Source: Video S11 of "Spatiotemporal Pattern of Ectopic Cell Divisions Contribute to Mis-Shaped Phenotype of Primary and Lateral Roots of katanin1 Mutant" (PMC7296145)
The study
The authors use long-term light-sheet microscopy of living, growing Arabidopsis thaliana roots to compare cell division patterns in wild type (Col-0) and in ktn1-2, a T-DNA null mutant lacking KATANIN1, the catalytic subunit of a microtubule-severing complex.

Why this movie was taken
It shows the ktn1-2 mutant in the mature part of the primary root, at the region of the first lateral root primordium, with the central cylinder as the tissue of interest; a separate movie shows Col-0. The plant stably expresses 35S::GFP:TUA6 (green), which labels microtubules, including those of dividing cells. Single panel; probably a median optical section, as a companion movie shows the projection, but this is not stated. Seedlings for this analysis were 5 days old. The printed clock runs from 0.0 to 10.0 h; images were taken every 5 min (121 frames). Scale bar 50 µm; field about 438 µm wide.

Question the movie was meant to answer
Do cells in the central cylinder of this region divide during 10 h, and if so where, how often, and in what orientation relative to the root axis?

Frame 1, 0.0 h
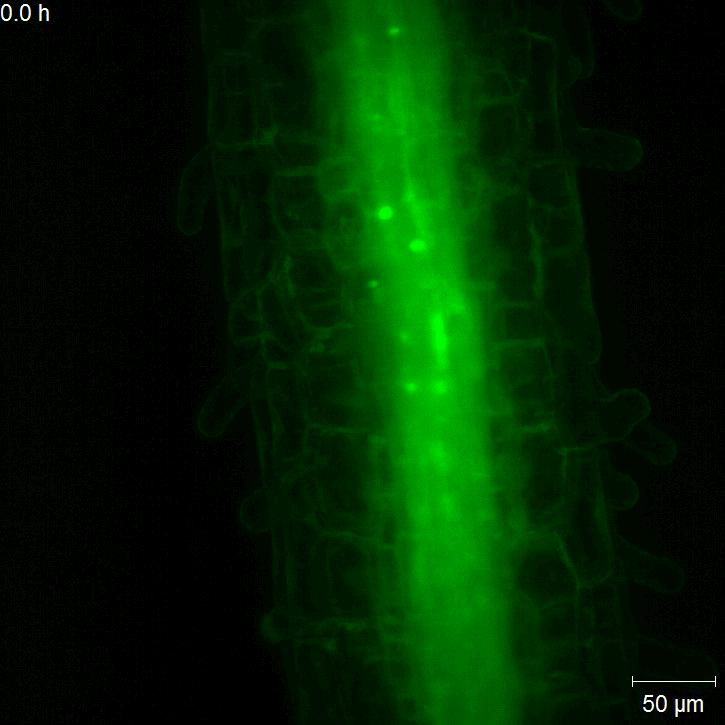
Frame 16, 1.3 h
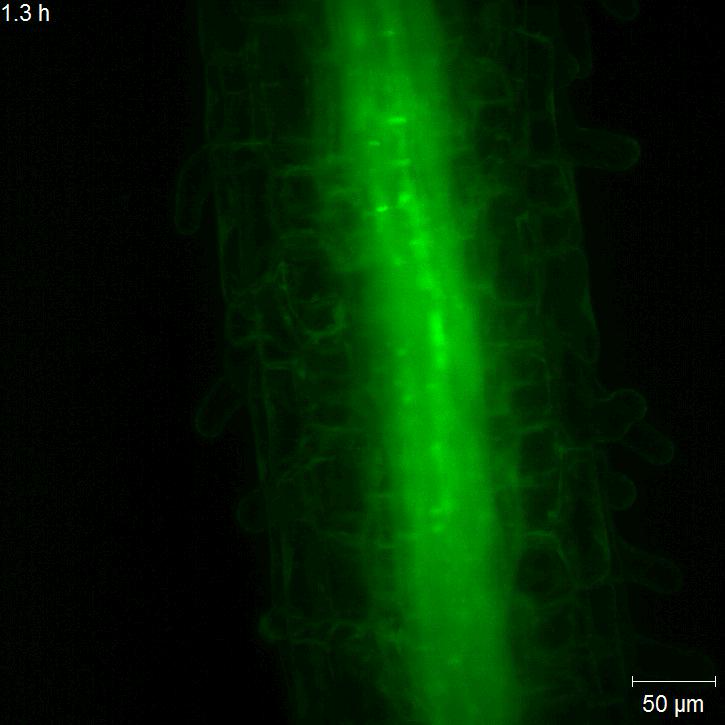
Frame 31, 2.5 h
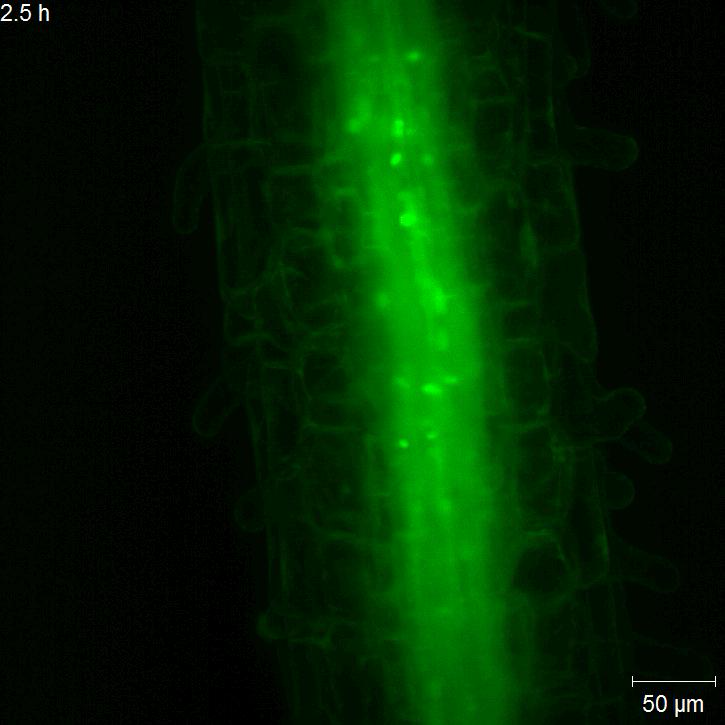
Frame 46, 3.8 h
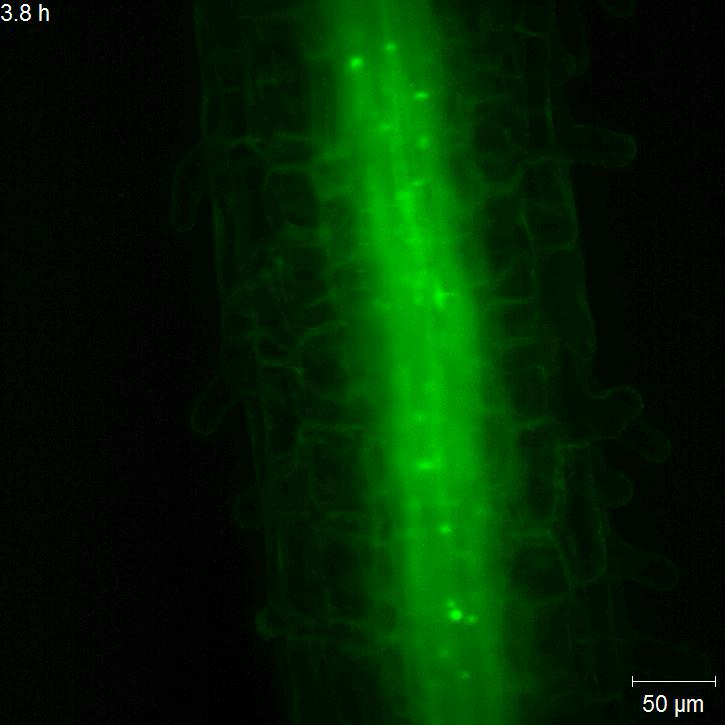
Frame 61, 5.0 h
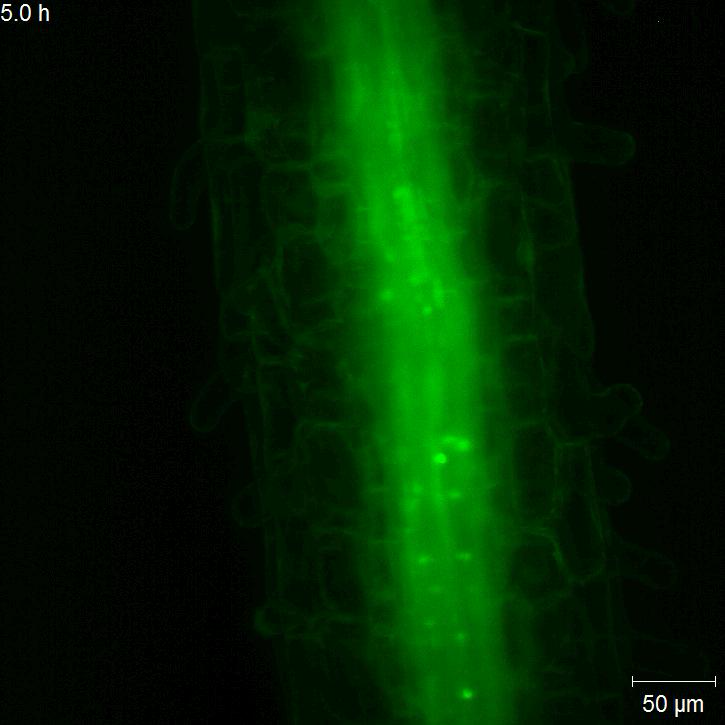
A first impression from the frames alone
Tubulin-rich cell loses its signal abruptly, and a patch just above it brightens afterwards. Seen: a streak about 35 µm long stays bright until about 1.4 h, is lost within one 5-min interval near 1.5 h, and is absent by 1.7 h while nearby tissue keeps its pattern. A patch immediately above, apparently in the same file, becomes distinct by about 2.0–2.5 h and then persists. Known: tracheary elements clear their contents rapidly after vacuole rupture, and sieve elements also lose much of their cytoplasm. Inference: this could be the terminal moment of a vascular element, with the next cell in the file following. A small change of focal plane, or the end of a stalled division, could look similar.

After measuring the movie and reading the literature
One root vessel-like cell goes dark within minutes
Inside one katanin-mutant root, a single rod-shaped, cell-sized region bright with labelled tubulin stays steady for about 1.4 hours, loses half its extra brightness between two frames 5 minutes apart and never recovers; why is not settled.

In the stele of this katanin-less root, at the level of the first lateral root primordium, one rod about 32 µm long and 9 µm wide is far brighter with GFP-tubulin than its surroundings from the first frame. It does not move, divide or change shape for 1.4 h. Between frames 18 and 19 it loses half of its contrast along its whole length: 56 to 29 grey levels, a step of -27 where all other steps have an SD of 1.8. The remaining half decays over about the next hour and the signal never returns. Flanks, cortical texture, sharpness and saturation show nothing unusual at that moment. The observation is real, once (1 of 1), and not a movement of the whole focal plane.

The timing of the patch above needs correcting. It was faintly there before; its left part brightens in the very interval in which the rod fades, its right part three frames later. The left part then drops at frame 45 while the right fades slowly, so it does not repeat the rod's history. A spot beside the rod, which goes on to divide, appears one frame before the loss. These coincidences come from one event in tissue full of divisions and carry little weight.

The deciding tests, neighbouring planes and a cell-type or vacuole marker, cannot be run on the published files. Sudden, whole-length, irreversible loss is what rupture of a vacuole or plasma membrane would give, and tonoplast rupture is an established last step of xylem maturation in Arabidopsis roots. Clearance of a vascular element is therefore the leading reading, but at only about 45%: no wall bands are visible, half of the contrast survives the step, and no second cell follows in 10 h. Accidental collapse beside the primordium and a local shift out of the plane, perhaps by the dividing neighbour, share most of the rest.

I first took the ladder-like files in the companion movie S12 for xylem in line with the rod. They are not: Figure S7 shows such ladders to be phragmoplasts projected over time, and the maximum over time of S11 matches S12 at r = 0.91, against 0.49 for the best single frame tested. S12 therefore neither identifies the file nor tests other planes.

The single comparable wild-type movie, S9, has no rod-sized step by the same search (0 of 1); with one plant of each genotype this says nothing about katanin. In the passages and figures I opened, the paper uses S11 to show and count divisions and does not mention the event. If vascular, this is an ordinary maturation event caught by chance.

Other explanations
1. Non-developmental collapse of one cell (light stress, or crushing next to the primordium): about 20%. For: the primordium borders this level (Fig. 8E-G); single event. Against: neighbours keep dividing afterwards (kymograph). 
2. Local displacement of the cell or its bright content out of the plane, e.g. pushed by the neighbour that enters division at frame 18: about 20%. For: neighbour spot appears one frame earlier; the patch above brightens in the same interval; half of the contrast remains. Against: no lateral shift or blur of the rod seen; texture of the whole field unchanged, which does not exclude a local shift. 
3. Contents moving up the file into the patch: about 5%. For: simultaneous gain above. Against: gain is about a quarter of the loss, display values in one plane, and the right part brightens 15 min later. 
4. Depolymerisation of a dense array in a living cell: about 5%. Against: would spread fluorescence within the cell rather than halve it. 
5. Other, including the end of a stalled division (under 2%; rod static, along the axis, without the V-shaped track seen for the dividing cells in the kymograph): about 5%. 
6. Global focus jump, splice, bleaching or saturation: rejected.

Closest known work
PMC5665488 (opened, passages) is the nearest: Arabidopsis root protoxylem matures by wall deposition, vacuole swelling, tonoplast rupture and clearing, staged along the file with a cytosol/vacuole dual marker. Same: sudden end of a vascular cell's contents in the root. Differs: identified protoxylem with markers; here unidentified cell, tubulin reporter, katanin mutant, mature zone. What is left as new is only one timed instance (within 5 min) in GFP-tubulin. 
PMC4823987 (abstract only): tracheary elements undergo protoplast autolysis, reduced MC9 coincides with death of neighbours; cell culture. PMC5357506 (abstract only): Zinnia xylogenesis as vacuolar cell death. PMC10489895, PMC5762813 (abstracts only): sieve-element clearance and enucleation. PMC5443160 (abstract only): ktn1-2 microtubules in cotyledon cells. None found with GFP-tubulin loss filmed in a single stele cell of a katanin mutant; the search covered seven queries.

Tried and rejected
Whole-plane focus jump, drift, splice, bleaching, saturation: no sign. Reading the banded 'ladders' in S12 as xylem walls, and hence the rod as the next element of a vessel file: rejected, since Fig. S7 and the time-maximum of S11 show them to be phragmoplast tracks. Using S12 as a z-test after 1.5 h: impossible, as it is projected over time. Banding within the rod: no clear short period. Sequential death of the cell above: only a partial fall of its left part at frame 44-45, and a bright spot just above went at about the same time.

